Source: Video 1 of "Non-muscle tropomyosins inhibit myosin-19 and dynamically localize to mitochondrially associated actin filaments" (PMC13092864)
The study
Myosin-19 (Myo19) is an actin-based motor found on the outer mitochondrial membrane. The authors use purified proteins and cultured cells to ask whether tropomyosins affect how Myo19 interacts with actin filaments.

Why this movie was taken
It is a test of the purified motor, apparently without tropomyosin. No cells are filmed. A truncated human Myo19 lacking its tail (Myo19-3xIQ, residues 1-834, made in Sf9 insect cells with its light chains) is biotinylated and, in the gliding assay described, held by neutravidin on the floor of a flow chamber. Rabbit skeletal muscle actin filaments labelled with rhodamine-phalloidin are added with ATP and excess calmodulin. Only actin is fluorescent (bright on grey); the motor is not visible. Single panel, fluorescence microscopy, 37 °C, one frame per second; the printed clock runs from 00:01 to 00:31, taken as minutes:seconds. Scale bar 5 µm. The file is identified from its single panel and order, as it carries no title.

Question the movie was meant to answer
Is the purified Myo19 active as a motor, and how do actin filaments behave on a surface coated with it?

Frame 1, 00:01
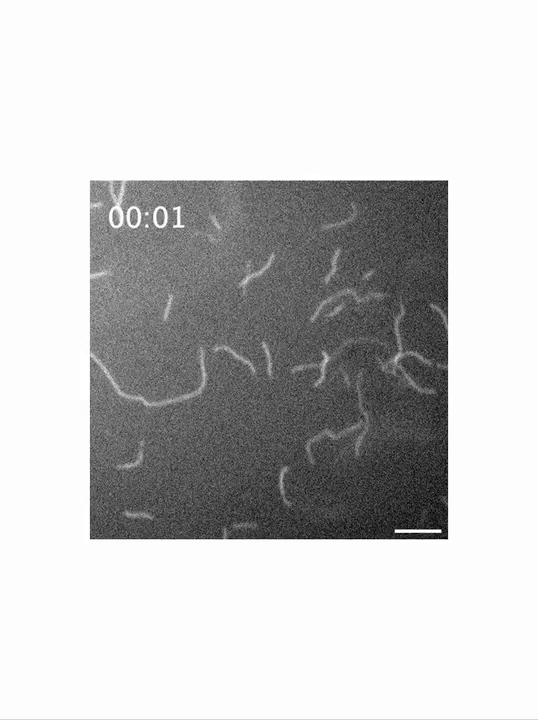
Each Myo19 head on the chamber floor is a small ATP-driven engine. It binds actin, releases phosphate and swings a lever arm stiffened by its light chains (excess calmodulin helps keep those sites filled; in other work it was needed for full gliding speed, PMC9929473), then lets go when new ATP binds. In cells this motor sits on the outer mitochondrial membrane. Here the membrane-binding tail is gone and neutravidin holds the motor still, so working heads should push the actin instead. Myo19 is known from other work to move toward the barbed end, so an active surface should drive each filament with its pointed end leading. Phalloidin stabilises the filaments, so any travel should come from sliding, not from growth and shrinkage.

The actin is already captured on the floor: most filaments lie sharply in focus, pointing in all directions, with some crossing. They range from just over 1 µm to at least 19 µm, the longest running out of the field. Several bend tightly within a micrometre or two, which is sharp for such a stiff polymer and suggests that heads hold them at several points along their length. A few fainter, blurred stretches are probably only partly attached. Binding alone does not prove motor activity, since inactive heads can also hold actin; the coming frames must show directed sliding along the filaments' own axes.

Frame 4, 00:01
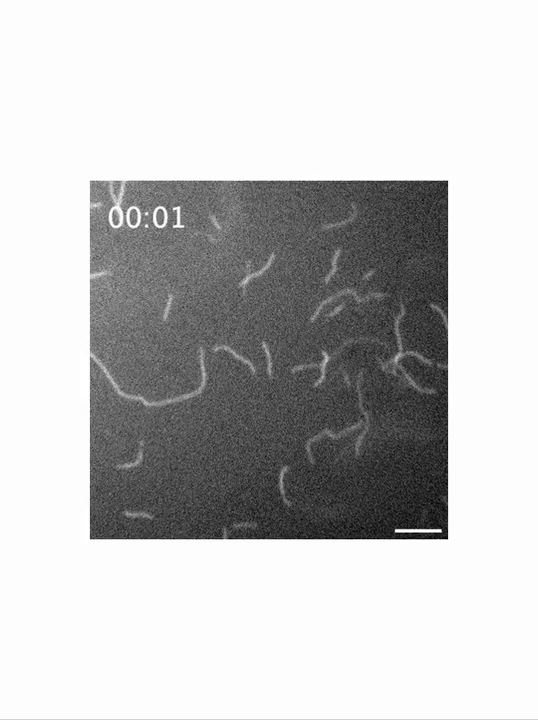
The actin filaments have not moved: every one keeps the same position, length and bends, from the long filament with its upturned end to the short rods and the crossed group. The printed clock still reads 00:01, so this is almost certainly the same one-second exposure shown again, with no new time for the motors to act. The stillness therefore says nothing about whether Myo19 is active, stalled or merely tethering actin. Even the blurred, probably loosely held stretches are unchanged, although free segments of a polymer this thin should wriggle thermally within a second, which fits a repeated exposure better than a surface of rigidly locked filaments. The test of sliding has to wait until the clock advances.

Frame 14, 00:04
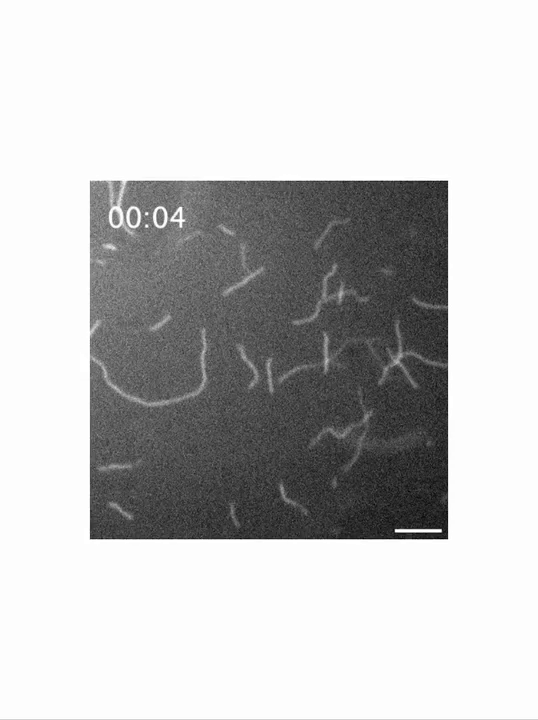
The Myo19 heads are working: actin now slides steadily across the floor. The long filament advances its upturned tip about 2 µm in three seconds while its body follows through much the same curve. A short rod and the vertical filament near the long one's tip move similar distances in other directions, roughly 0.6-0.7 µm/s if the clock is exact. Drift or flow would carry everything the same way, and diffusion would not keep each filament moving end-first. Filament polarity probably sets each direction, with the pointed end leading, although the ends are unmarked here.

Each leading tip probably finds new heads as it advances, so it can veer, and the rear is drawn after it. One short filament near the lower edge pulls its tail around a sharp corner and straightens, which argues against permanent anchoring at that bend. Speeds look alike in short and long filaments, suggesting that neither is held back much by inactive heads. The faint segments shift less coherently, consistent with loose attachment.

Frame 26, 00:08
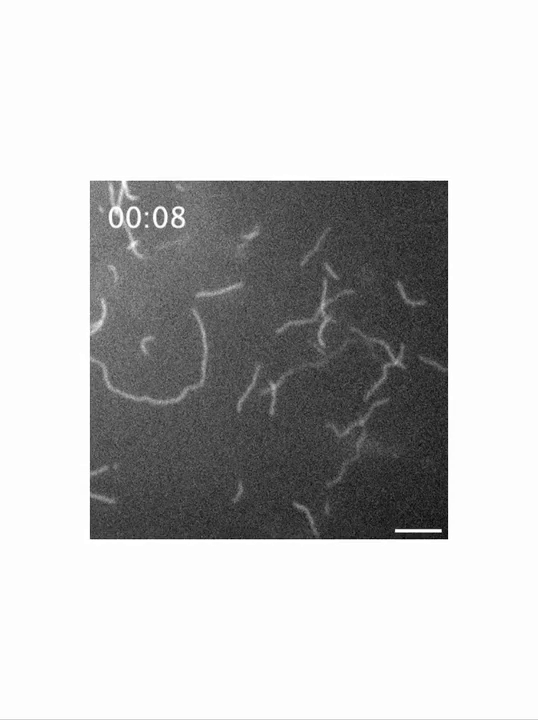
Myo19 keeps driving actin at about 0.5-0.7 µm/s, so the sliding is sustained. The clearest case is the kinked filament beside the long one: its leading end advances while the bend stays in place, and the rest is threaded through until it lies nearly straight. Successive heads probably take over the same path, steering each part after the tip.

Steering can also bend actin very tightly. The short rod inside the long filament's curve turns into a hook about a micrometre across, but its leading end still gains roughly 0.7 µm in each second, so it has not stalled. The tip has probably been caught by heads off its old line and led around a sharp turn, with the tail still to follow. The long filament advances and veers inward, but its rear half becomes wavy, which suggests compression from uneven drive or drag. This tempers my earlier view that inactive heads hold back little.

Filaments also slide over one another without an obvious halt. In the crossed group, an apparent loop forms and opens, more likely two filaments meeting and parting than one breaking, since a separate short rod was already there.

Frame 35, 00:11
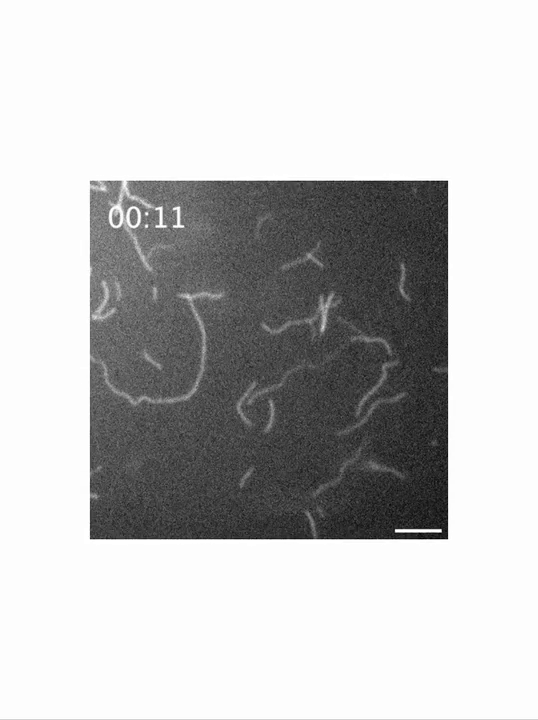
Myo19 keeps the actin sliding at about 0.5-0.7 µm/s, and tight bends prove temporary. The hooked rod straightens within a second: its leading end moves on at the usual pace while its tail swings sideways by about 1.7 µm, faster than sliding. The tail was therefore probably held by few or no heads, and the stiff actin released its stored bending energy by whipping it into line. The long filament's waves have partly smoothed as its tip advances about 1.5 µm, but a small kink persists further back, so drive or drag probably still differs along its length.

Elsewhere, the formerly straight filament below the crossed group steers its tip into a new hook while continuing to travel, showing that bending need not mean stalling. Filaments pass over one another in different directions, and one slides clear of the long faint strand. That strand's front also advances about 2 µm, so its faintness does not go with poor transport.

Near the lower right, a blurred smear sharpens into a filament, probably actin being captured from solution by surface heads.

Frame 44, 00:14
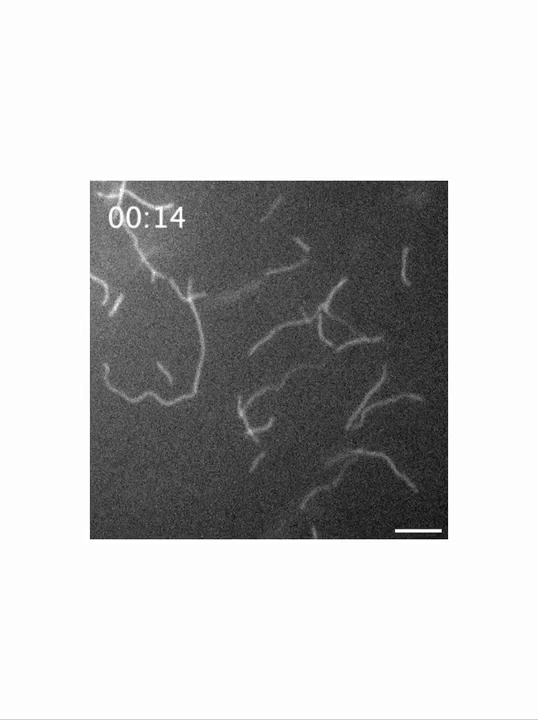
Myo19 keeps driving actin at about 0.6 µm/s, and encounters between filaments do not stop it. Two curved filaments below the crossed group briefly meet and appear to form a ring, but then slide across each other. One straightens as its body is drawn past its bend, while the other curls around a tighter path. Two neighbours lying side by side further on travel in opposite directions, as expected if each filament's polarity sets its heading.

The long filament's drive remains uneven. Its tip pushes about 1.8 µm beyond a crossing filament and its tail follows, but the waves in its rear half broaden again and its main turn sharpens into a corner. The earlier smoothing was therefore temporary; local heads probably push and hold unequally.

The filament landing near the lower right now shows about twice its earlier sharp length while its front advances. Phalloidin makes growth unlikely; successive heads have probably pulled its loose rear down to the surface, supporting capture from solution.

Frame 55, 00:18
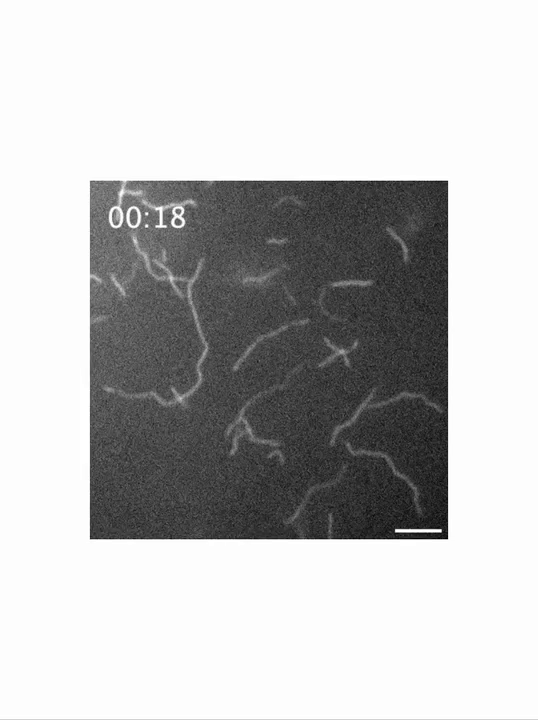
Myo19 keeps sliding actin at roughly 0.6-0.7 µm/s, and one encounter now shows how polarity sets direction. Below the crossed group, two filaments briefly look like one continuous bent strand before a gap opens. This is probably not breakage: their outer ends already moved in opposite directions, whereas pieces of one filament would share a polarity and be driven the same way.

The long filament's tip advances about 2.6 µm, and its hooked tail is drawn out nearly straight. Its sharp corner softens into a wavy turn, so push and hold remain uneven along it. The short rod inside the curve bends briefly, straightens, then slides across that filament, so neither stops the other.

The long faint strand slides on with its front in focus; its rear is the dimmer part, probably lying less close to the surface. Higher up, a blurred patch of actin changes shape every second beside a filament about 5 µm long. That filament keeps much the same length and pace throughout, so the blur is probably a separate filament fluctuating thermally near the floor, not yet held by enough heads to be driven.

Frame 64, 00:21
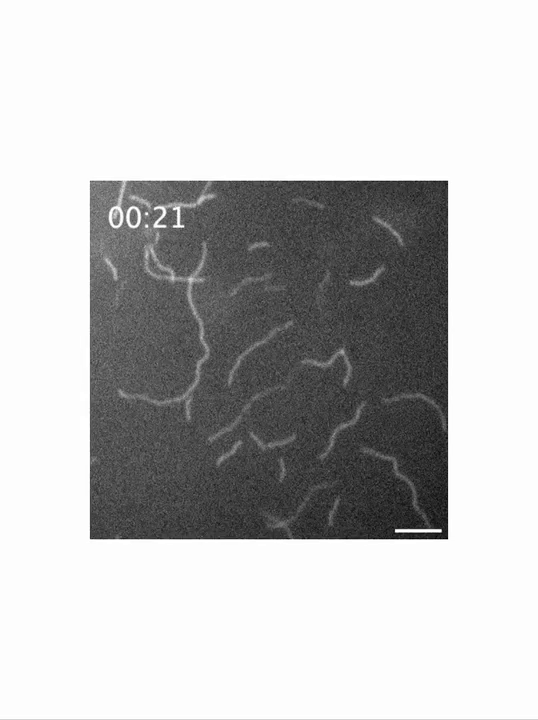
Myo19 keeps driving actin at about 0.5-0.7 µm/s. A rod about 2 µm long and the far longer looping filament travel similar distances, roughly 2 and 1.7 µm in three seconds. Speed thus depends little on length, so it is probably set mainly by how fast the heads cycle rather than by how many act on each filament.

The long filament's lower turn relaxes into a smooth curve as its tail is drawn in, although a bend in its mid-body persists, so drive or drag stays uneven there. Near its tip, two filaments slide past each other in opposite directions, and one crosses the long filament without stopping.

The small X-shaped pair becomes an inverted V because each filament pulls its tail up to the crossing. This looks like one kinked filament, but two separate filaments formed it. A smaller V further down has the opposite origin: it is the once-kinked filament beside the long one, about 5.4 µm long since the first frames, now turning sharply. Its signal dips at the corner, so the filament may be failing there. The long faint strand's leading end advances about 2 µm, still in focus.

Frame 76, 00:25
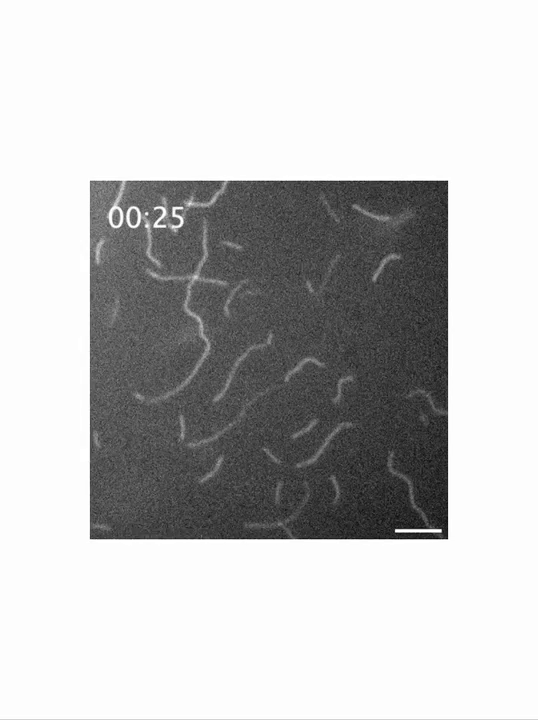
Myo19 sustains sliding at about 0.5-0.7 µm/s. The filament crossing the long one advances roughly 2.4 µm and draws its tail around the corner, while its former neighbour slides away in another direction. The long filament's tip gains about 2.6 µm and its tail follows, but a new kink forms just behind the crossing and the mid-body bend stays in place, so push and drag remain uneven.

Two joined shapes separate in informative ways. The inverted V splits at its apex and both arms travel away from the joint. Pieces of one filament would share a polarity, so this supports two separate filaments. The smaller V almost certainly breaks. It was a single filament of about 5.4 µm; now pieces of 2.3 and 3.2 µm, which add up to that length, part at the sharp corner. The front piece slides away while the rear piece follows its old heading toward the corner and past it, as two halves of the same polarity should. Heads pushing and holding unequally at the turn probably snapped it; in other gliding assays filaments usually break at sharp turns (PMC7948409). Both pieces keep sliding at about 0.65 µm/s, so each still engages working heads.

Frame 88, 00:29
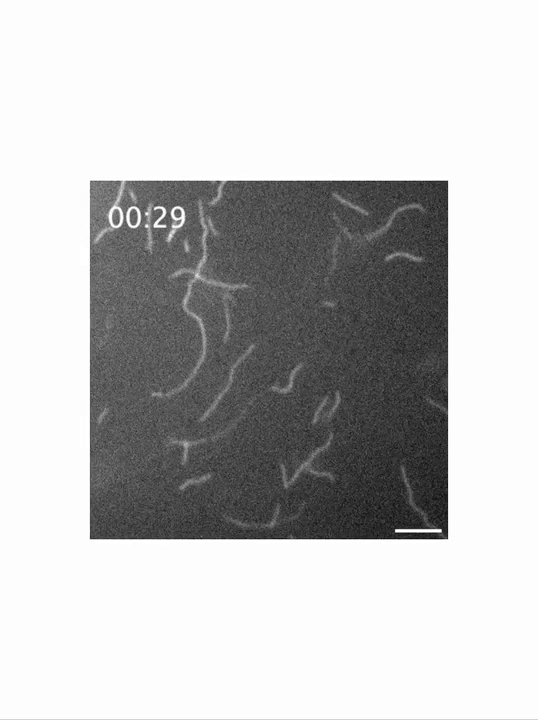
Myo19 still drives actin at about 0.5-0.7 µm/s, with no sign of running down. The long filament's tip and tail each advance roughly 2 µm, and its lower mid-body relaxes into a smooth arc, although the bend just behind the crossing persists. That leaves uneven drive or drag there.

Filament ends can also meet by chance and look like one kinked strand. The faint strand and a short rod touch as an L, then become a cross and a T as each keeps its own heading. Below, the rear piece of the broken filament meets another filament tip to tip as a V. These two were separate before they touched, and both arrive with their leading ends at the joint, unlike the V that broke. The front piece, meanwhile, passes another short filament side by side in the opposite direction.

Near the upper right, a blurred stretch sharpens beside another filament, the two briefly form a V, then both slide away from the joint. The first filament keeps its length, so this is probably a second one captured from solution and driven by its own polarity.

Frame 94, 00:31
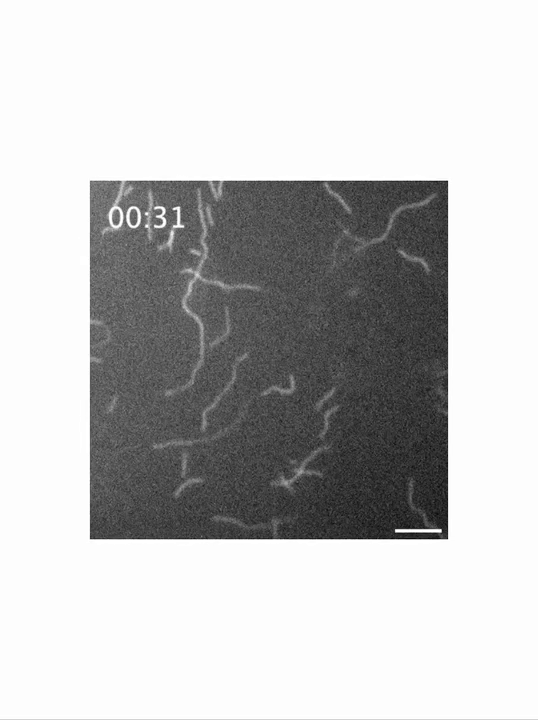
Myo19 is still driving actin at about 0.6-0.8 µm/s as the clip ends, so the purified motor is active without visible decline over 30 s. The long filament's tip gains about 1.3 µm and its tail follows, with the bend behind the crossing still in place. A fainter filament beside it, below the crossing, veers its tip into a new corner, and the T resolves as the short rod slides off the faint strand.

The shortest filaments show what happens when few heads hold actin. A rod about 1 µm long, beside the long one, swivels from near vertical to near horizontal within a second, probably pivoting on one or a few heads. Another short piece vanishes, leaving a faint blur nearby, so it has probably detached.

At the left edge, a loop about 2 µm across comes into view, but not all at once: a faint curved filament was already there, and a brighter short one slides in from outside the field and meets it. Gliding can account for this, with the faint filament perhaps pulled closer to the surface.

Filament polarity and any effect of tropomyosin remain untested here.

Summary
Surface-held Myo19 heads take turns binding actin, stroking and releasing with ATP. Because the motors are fixed, the filaments move. The repeated 00:01 frame shows actin already captured. From then to 00:31, filaments slide along their own axes in many directions at about 0.5-0.8 µm/s, without visible decline.

Leading tips wander and bodies follow, probably because successive heads guide each part along the same path. Drive is locally uneven: the long filament's waves and bends come and go, and a short rod is steered into a hook by 00:08, then whips straight within a second without its leading end stopping. Filaments cross without halting; most apparent rings, V shapes and joined strands are separate filaments that part as each keeps its own heading, probably set by polarity. One is different: at 00:21-00:22 a single 5.4 µm filament almost certainly breaks at a sharp turn, and both pieces glide on.

Attachment changes too. Blurred actin sharpens near the lower right at 00:11-00:14 and the upper right at 00:25-00:28, probably through capture from solution, and one short piece probably detaches at 00:30.

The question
The movie clearly shows an active surface. Filaments glide continuously and independently, end-first, which drift, diffusion or phalloidin-stabilised actin growth would not explain. The long filament alone advances roughly 18 µm in 30 s, while its full length, once in view, stays at about 25 µm. Filaments bend, steer, cross and remain mostly attached.

Attributing the force to Myo19 rests on the stated preparation: the motor is unseen, and no motor-free, ATP-free or inactive-motor control is shown. Filament polarity is unmarked, so direction is untested. My speeds come from a few filaments in one field; they exceed the roughly 0.36 µm/s reported for a similar construct at 37 °C (PMC9929473), so preparation and conditions matter. The apparent absence of tropomyosin makes this at most a baseline; it says nothing about tropomyosin's effect.

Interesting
1. Short and long filaments move at similar speeds, and rods of about 2 µm stay bound. Heads may spend much of each cycle attached, as kinetic studies of Myo19 suggest (cited in PMC9065997), or surface density may be high. Confidence is moderate for the speed pattern, low for the cause. Measure speed, run length and detachment against filament length while diluting Myo19.

2. Bends can stay in place while actin threads through, as behind the crossing at 00:25-00:31. Fixed patches of strong drive, or of inactive, holding heads, could cause this. Confidence is fairly high for the bend, low for the cause. Test whether later filaments bend at the same sites, map labelled motors, and remove inactive heads by actin-ATP affinity spin-down.

3. Gliding can sever actin. A filament followed as one for 20 s parts at its sharp corner into pieces of 2.3 and 3.2 µm that keep its original polarity. Confidence is fairly high for the break, moderate for motor-driven bending as its cause. The paper's Video 2 legend reports shredding at high motor concentration, and filaments there are shorter on the surfaces with more motor. Count breaks against motor density and local curvature, and test whether tropomyosin-coated filaments break less.

